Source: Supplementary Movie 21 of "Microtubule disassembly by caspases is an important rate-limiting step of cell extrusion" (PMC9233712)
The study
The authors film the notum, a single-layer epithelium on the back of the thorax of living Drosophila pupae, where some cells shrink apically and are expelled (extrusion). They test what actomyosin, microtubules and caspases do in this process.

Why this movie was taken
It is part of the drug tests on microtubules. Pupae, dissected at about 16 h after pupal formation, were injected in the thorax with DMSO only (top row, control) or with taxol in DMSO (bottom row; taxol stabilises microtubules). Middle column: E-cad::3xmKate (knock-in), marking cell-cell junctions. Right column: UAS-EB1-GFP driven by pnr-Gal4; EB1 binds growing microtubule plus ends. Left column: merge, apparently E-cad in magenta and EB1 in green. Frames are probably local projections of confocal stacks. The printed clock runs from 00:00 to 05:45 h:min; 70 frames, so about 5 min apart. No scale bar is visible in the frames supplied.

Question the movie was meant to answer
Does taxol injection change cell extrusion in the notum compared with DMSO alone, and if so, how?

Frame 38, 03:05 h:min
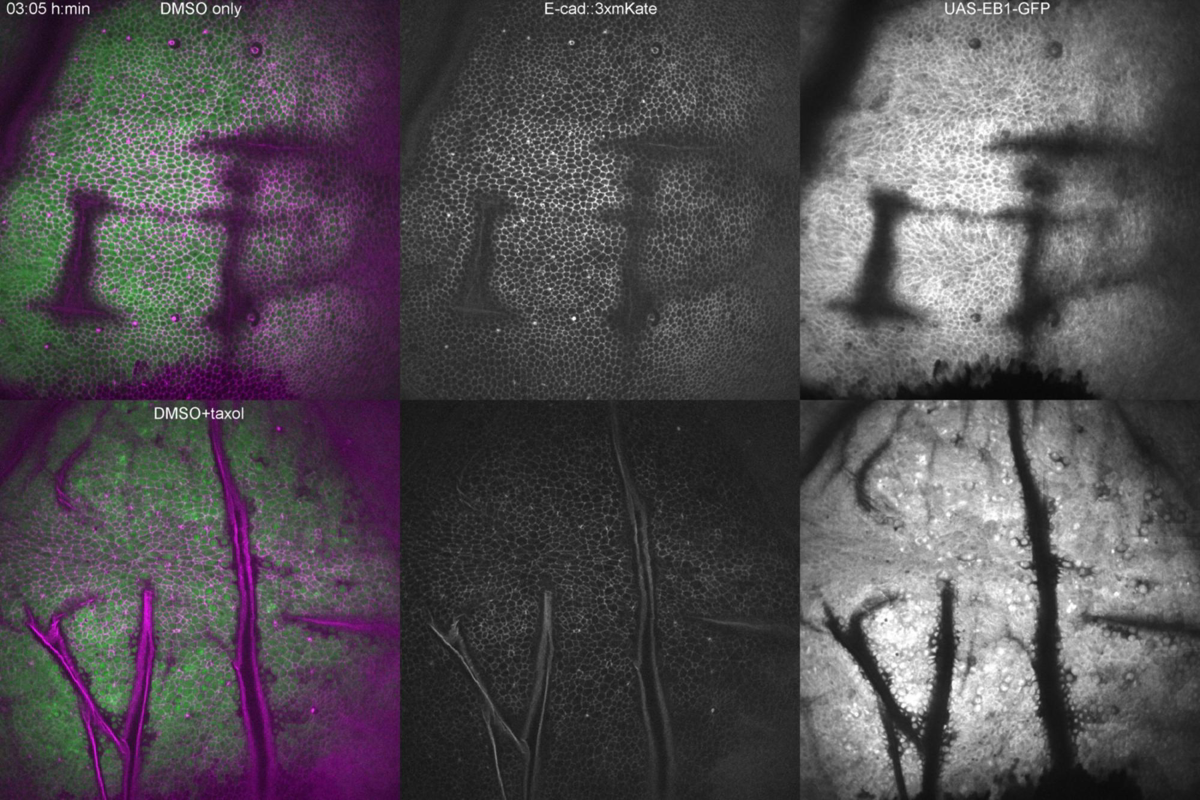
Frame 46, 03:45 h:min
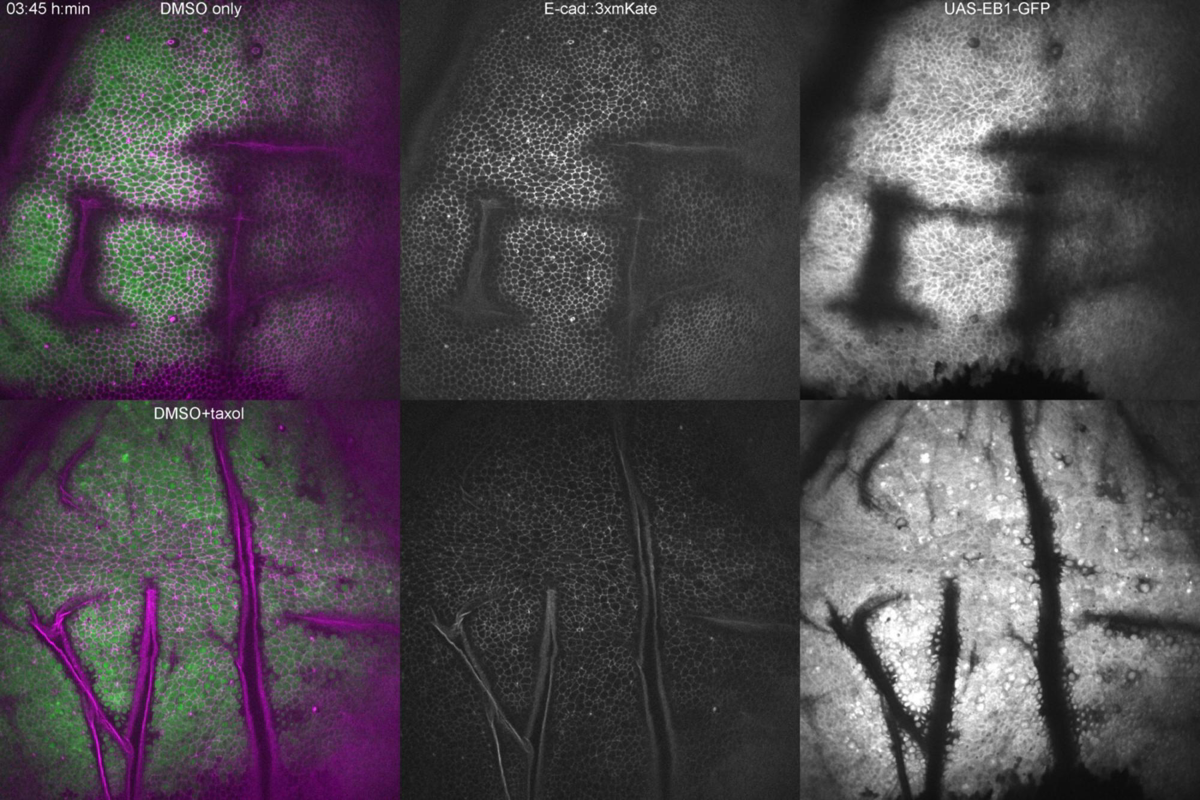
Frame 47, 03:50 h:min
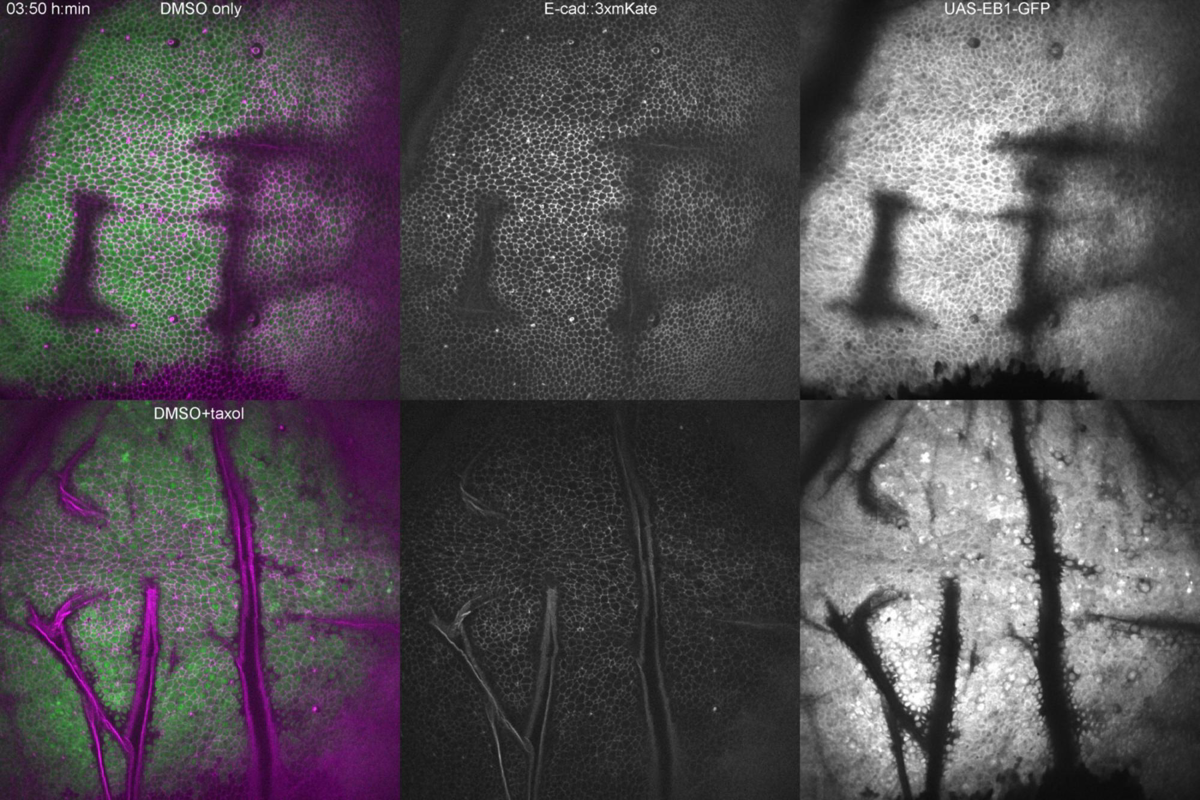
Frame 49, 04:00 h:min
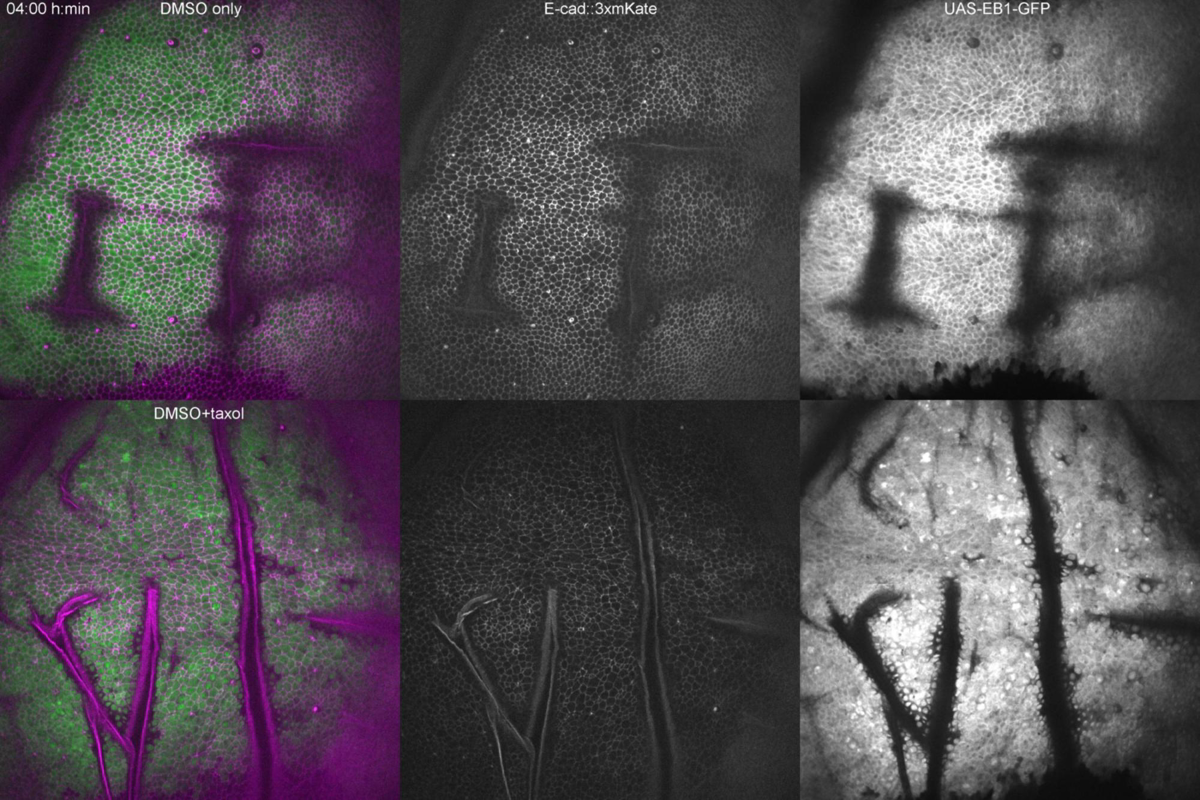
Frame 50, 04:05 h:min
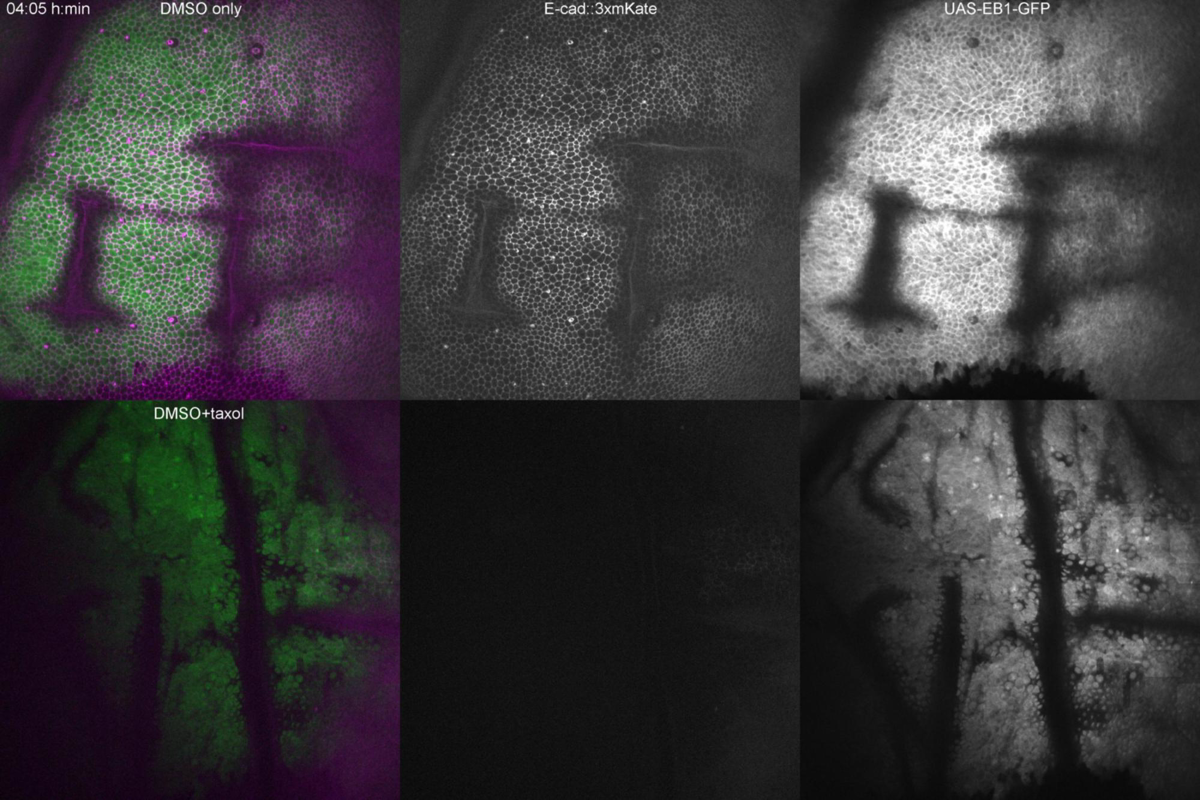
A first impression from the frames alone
Both pupae show a shared long pause in extrusion and resume within ten minutes of each other. Seen: no control cell is tagged from 02:45 to 04:15, and no cell in either pupa from 03:15 to 04:15. Tags resume at 04:20 in the control and 04:30 under taxol, and 12 control and 7 taxol tags follow by 05:30. Focal problems overlap only part of this pause, since many polygons are clear throughout. Inference: extrusion may come in bouts set by developmental age, tissue-wide mechanics or refractory survival signalling, and not as independent random events. Two separately imaged pupae pausing together would suit a developmental clock. The same pattern could come from uneven manual annotation or chance.

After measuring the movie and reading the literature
Extrusion lull in control pupa, not shown shared
In the one control fly pupa, cells leave the epithelium much less often for about an hour and a half before losses pick up again, but the gap in the taxol-treated pupa is no longer than chance allows and could not be re-scored, so a pause shared by both animals is not shown.

What could not be tested comes first: whether taxol-treated cells really stopped leaving. Every detector I tried fails on tagged taxol cells, so the taxol half rests on 15 dots alone.

The first reader counted the dots correctly. The control pupa has 28, none from 02:45 to 04:15; the taxol pupa has 15, none from 03:15 to 04:25. They restart ten minutes apart, and 12 and 7 follow.

Is it a pause in cell loss, or in tagging? In the control the tissue stays sharp. Without using the dots, I looked for cells that vanish for good. This finds 6 of 10 early and 9 of 10 late tagged extrusions (chance 11% and 16%). In equal 70-min windows before, during and after the lull it counts 12, 3 and 21 (p=0.035 and p=0.0003). So cell loss slowed in this one animal. Three results weaken a sharp pause. A shrinkage-based detector sees the late rise but no earlier fall. Dots thin out before the lull, and from that lower rate an empty stretch has p=0.012. By eye, one cell probably closed untagged within the lull and another clearly did at its end. The dots are therefore incomplete, and this is a dip and not a stop.

Is it shared? The control gap is improbable at a constant rate (p=0.0006); the taxol gap is ordinary (p=0.20). Sliding one dot train against the other gives an equally long joint gap in 25% of positions and an equally close restart in 37%. As inference, taxol is reported to lengthen extrusion more than threefold, so a common start signal should delay taxol closures.

Does it repeat? In 0 of 4 pupae in Movies 17 and 18, none DMSO-injected. Event-matched regions reach a 20-frame gap in at most 2.5% of cases.

The paper plots durations only, with cells aligned by their end, and scoring was manual and not blind. The nearest known effect, ERK protection for about an hour, acts on neighbours only.

Conclusion: a real dip in one control pupa, cause untested, probably overlapped by chance by a sparse taxol record. A shared clock is not excluded, but nothing here requires it. Automatic detection on raw stacks of several closely staged, injected and uninjected pupae would settle it.

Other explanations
1. Clock or tissue signal shared by both pupae. For: both tag trains empty 03:15-04:15, restart 10 min apart. Against: taxol gap ordinary, coincidence 25-37%; taxol delay argument (inference); 0 of 4 other pupae. Taxol closures untestable. About 0.07.
2. Uneven manual tagging. For: scoring by hand and not blind; at least 2 untagged control closures; 15 taxol tags here against n=36 in Fig. 6o (pupae per condition not clear). Against, control only: 3 v 21 onsets found without dots. About 0.1 for the control; it could well explain the taxol gap.
3. ERK survival pulses giving a refractory time. For: about 1 h protection of neighbours in this tissue. Against: it is local, and no ERK or caspase signal is shown here. About 0.1.
4. Simple late rise of the extrusion rate with no separate early bout. For: a check, thinning tags. Against: 16 early tags, 12 v 3 onsets (p=0.035). About 0.1, overlapping with the main reading.
5. Focus or imaging fault in the control: about 0.03 (a check against).
6. Constant-rate chance in the control: about 0.03 (p=0.0006, post hoc).

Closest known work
PMC13687027 (opened, passages only): nearest. Same tissue; restates that an extruding cell triggers ERK pulses in neighbours that block caspase for about 1 h. Same: a timescale of about an hour in which deaths are held back. Differs: neighbours only, not the whole scored field.
PMC10323232, DeXtrusion (opened, passages only; figure not viewed): same tissue; Fig. 2E plots the cumulative number of extrusions over developmental time in one test movie. Differs: no pause is described in the passages read.
PMC9233712 (source, opened): same movie, durations only.
Valon et al. 2021, PMC8221813: tried, not available.
Left as new: only a dip across the scored field in one injected pupa, cause unknown.

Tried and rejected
Long-track detector with strict area limits recovered few tags; its loosened candidates were mostly neighbour swaps. Taxol re-scoring was dropped after four failed positive controls. The joint constant-rate test was set aside for circular shifts, because the control alone breaks constancy. A previous count of about 19 late onsets is corrected to 21. Searches 25-27, 30 and 35 found no paper on synchronised pauses in notum extrusion; search was limited to open papers.

